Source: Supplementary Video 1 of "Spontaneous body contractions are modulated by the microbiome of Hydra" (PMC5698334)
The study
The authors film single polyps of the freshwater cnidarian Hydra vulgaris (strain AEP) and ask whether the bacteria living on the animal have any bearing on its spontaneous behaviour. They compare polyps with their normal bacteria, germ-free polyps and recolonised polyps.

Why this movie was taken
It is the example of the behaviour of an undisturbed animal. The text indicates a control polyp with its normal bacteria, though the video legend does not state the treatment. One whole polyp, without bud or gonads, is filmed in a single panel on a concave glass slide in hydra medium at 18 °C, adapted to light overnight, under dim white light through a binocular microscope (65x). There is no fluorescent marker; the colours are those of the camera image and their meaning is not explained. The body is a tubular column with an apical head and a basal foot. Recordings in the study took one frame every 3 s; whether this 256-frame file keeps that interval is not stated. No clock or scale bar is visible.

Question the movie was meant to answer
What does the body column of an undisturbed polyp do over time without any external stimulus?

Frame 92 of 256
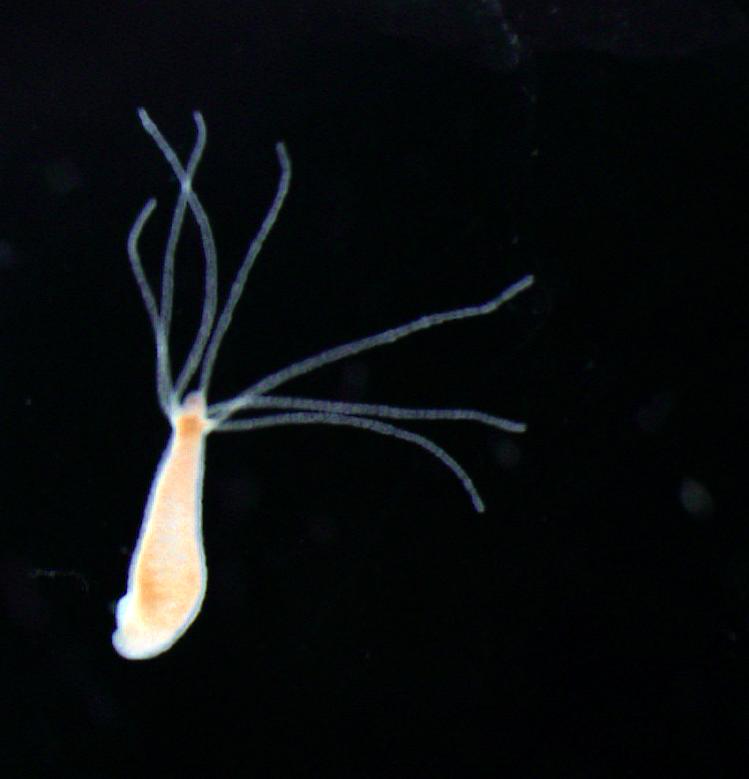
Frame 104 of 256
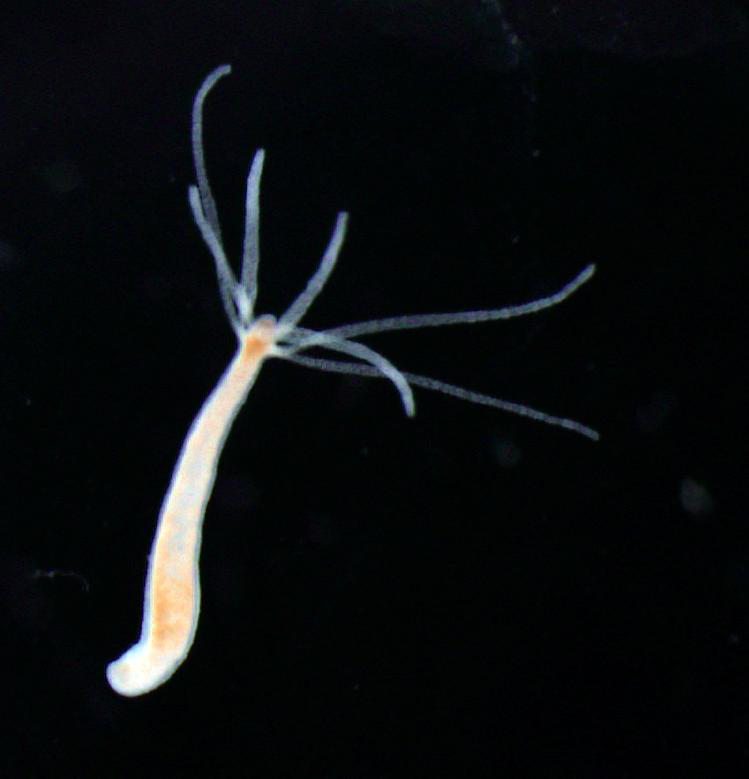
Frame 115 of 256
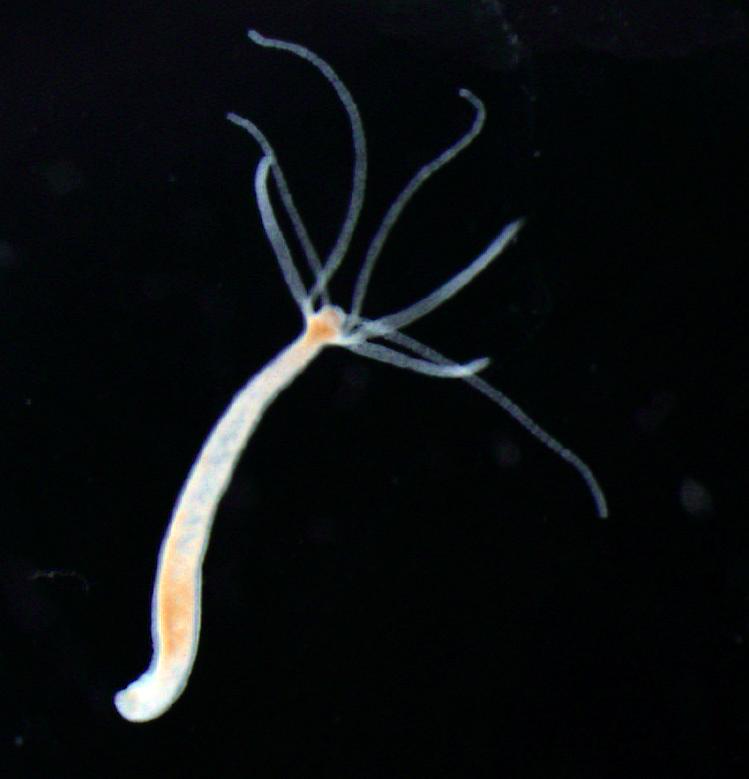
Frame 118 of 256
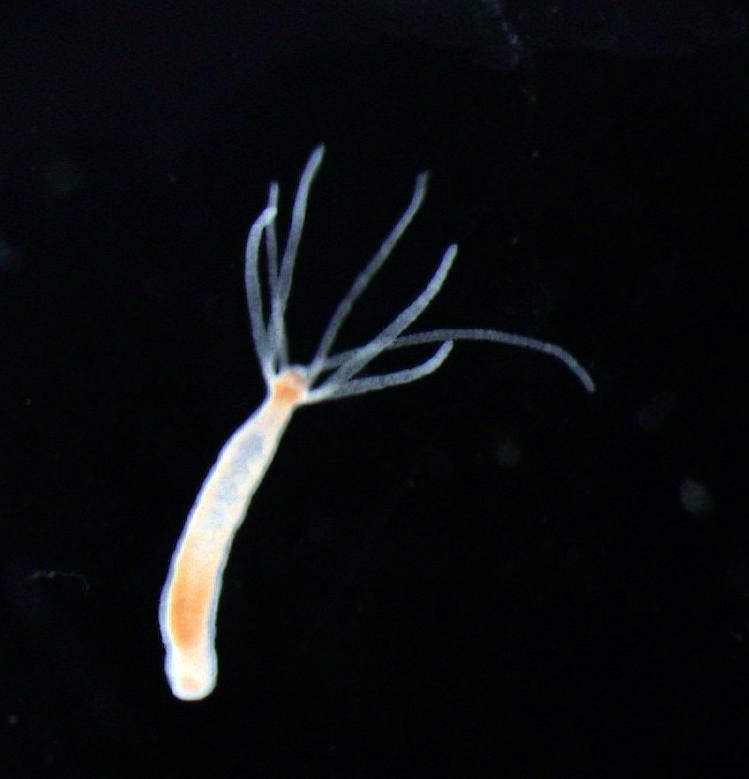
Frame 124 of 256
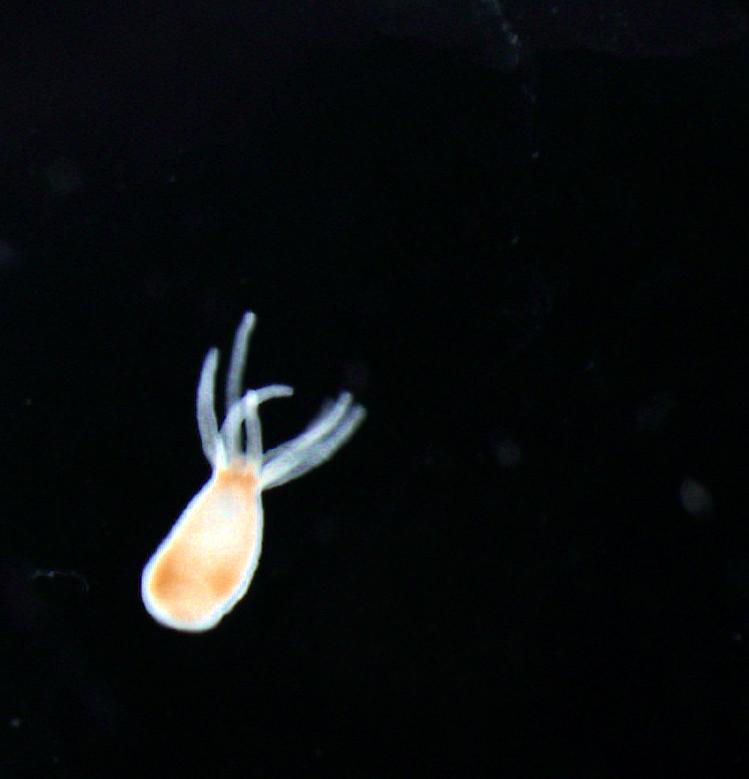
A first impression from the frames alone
Sets of tentacles exchange short and long states without the column. Between collapses some tentacles shorten and thicken while others stay thin, then the groups swap (clearest at frames 104 to 115 and 216 to 225), while the column keeps lengthening. Partly independent tentacle activity is known in Hydra. A swap, with just-relaxed tentacles spared, could mean a travelling drive with a refractory period, mutual inhibition through the ring of nerves around the mouth, or fluid passing between hollow tentacles. Chance staggering of independent pacemakers could look the same.

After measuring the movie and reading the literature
Hydra's tentacles shorten at staggered times between collapses
In one undisturbed Hydra, tentacles shortened and re-grew at staggered times between all four pairs of body collapses, often while the body kept lengthening, but they took turns no more than uncoupled tentacles with the same rhythms would.

What counts against the idea. If sets of tentacles truly exchanged states, each wave should consist of the tentacles spared by the last. That held exactly in 1 of 11 wave pairs; seven uncoupled simulated tentacles do as well (1.6-2.0). Planted tight alternation gives about 9 of 11, so the test can see it; it cannot see loose alternation. Order around the mouth, a second polyp and neural activity could not be examined.

What the animal does. While the column re-extends after a collapse, single tentacles shorten and thicken within 6-12 s, then lengthen over 30-45 s, in 4 of 4 intervals. In frames 92-117 the groups are {C,E}, {A,B,D,F}, {C,E,G}, and the column doubles in length. At frames 222-223 the four spared at 215-216 shorten. Twice, at 52-56 and 167-170, the column shortened too.

What it means. A tentacle that has just contracted is still re-extending; its own intervals are 27-54 s. With these intervals, and a restart of all tentacles by the collapse, uncoupled tentacles reproduce both the coincidences (46 observed; 45 and 58 simulated) and the turn-taking (54% of spared tentacles join the next wave; 58-60% simulated). Local jitter gives fewer coincidences than seen (p 0.003-0.03), so timing is not random; the restart suffices, but a weak shared drive remains possible. Fewer repeats than simulated under one grouping rule (4% vs 11-12%) and more under the other (43% vs 32-33%) point in no consistent direction. Spared tentacles E and G did not lengthen faster during a wave, against fluid transfer. Pacemakers and the reset are inferred, not seen.

What is in print. The returned text, Figs 2-4 and the supplementary PDF name no single-tentacle events. Video 2 is the same recording, and its whole-silhouette curve carries the waves as four plateau dips while the column lengthens. So in this recording the shape measure mixes tentacle and column state; contractions were counted by hand. Individual, oscillatory tentacle movement is already listed for Hydra, and a 1971 title names pacemaker activity in isolated tentacles (not read).

Verdict. Staggered tentacle contraction is real in this one polyp. Coordinated swapping is not supported, and the ordinary explanation suffices.

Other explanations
1. Shared excitatory drive answered only by recovered tentacles. For: five tentacles starting within 9-12 s (f39-42, f152-156); jitter test. Against: reset-matched simulations need no coupling. Probability 0.20.
2. Mutual inhibition or travelling drive round the nerve ring. For: the f95/101/111, f41/48/55 and f215/222 sequences by eye. Against: 1 of 11 exact exchanges, no excess over uncoupled tentacles, interleaved sets with no visible travelling order in projection. Loose alternation (2-3 frame jitter) is not excluded: planted phase concentration 0.22 and 0.09 versus 0.20 observed. Ring position in 3D could not be tested. Probability 0.06.
3. Fluid passing between tentacles. Predicts faster lengthening of spared tentacles. Not seen in the two tracked closely: E 12-18 px/frame during wave 2 versus 21-22 before; G 2-5 versus -1 to 4. Two tentacles in one wave; intended cross-check of more was not made. Probability 0.04.
4. Tilt, crossing tips or identity swaps. Shortened tentacles also thicken and brighten, so not the main cause; identity is doubtful for left-crown tips at f57-63, f163-168 and f207-215. Probability 0.02.

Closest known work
Nearest opened: PMC5922975 (passages). It lists 'individual tentacle movement' and tentacle swaying among Hydra's simple behaviours, which can be oscillatory and overlapping. Same kind of behaviour; the passages read do not follow single tentacle lengths. Left as new: only a per-tentacle timing table from one animal, and that it needs no coupling.
PMC5698334 (source, opened): same recording, waves unnamed.
PMC7452734 (opened; only reference list matched): cites Rushforth & Burke 1971, 'Pacemaker activity of isolated tentacles'. That paper was not read; its title supports tentacle-autonomous rhythms.
PMC10770230 (passages): nerve-free Hydra contract tentacles under strong stimulation; no order between tentacles in the passages returned.
PMC8144215, PMC13690700, PMC10942621, PMC3882753 (opened by word search): no sequence of single tentacles found in returned passages.

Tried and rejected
A check found too few tips; a check returned nothing; a check's automatic crown point jumped and was replaced by hand keypoints. Strict two-set clock rejected: set sizes and gaps vary. Fluid exchange: no compensating elongation in two tentacles. Frame differences show no obvious repeat or cut. Not run: cross-correlation by ring position (3D order not visible), calcium imaging, nerve-ring cuts, a second polyp. Onsets were read after seeing the waves, so p values are descriptive.

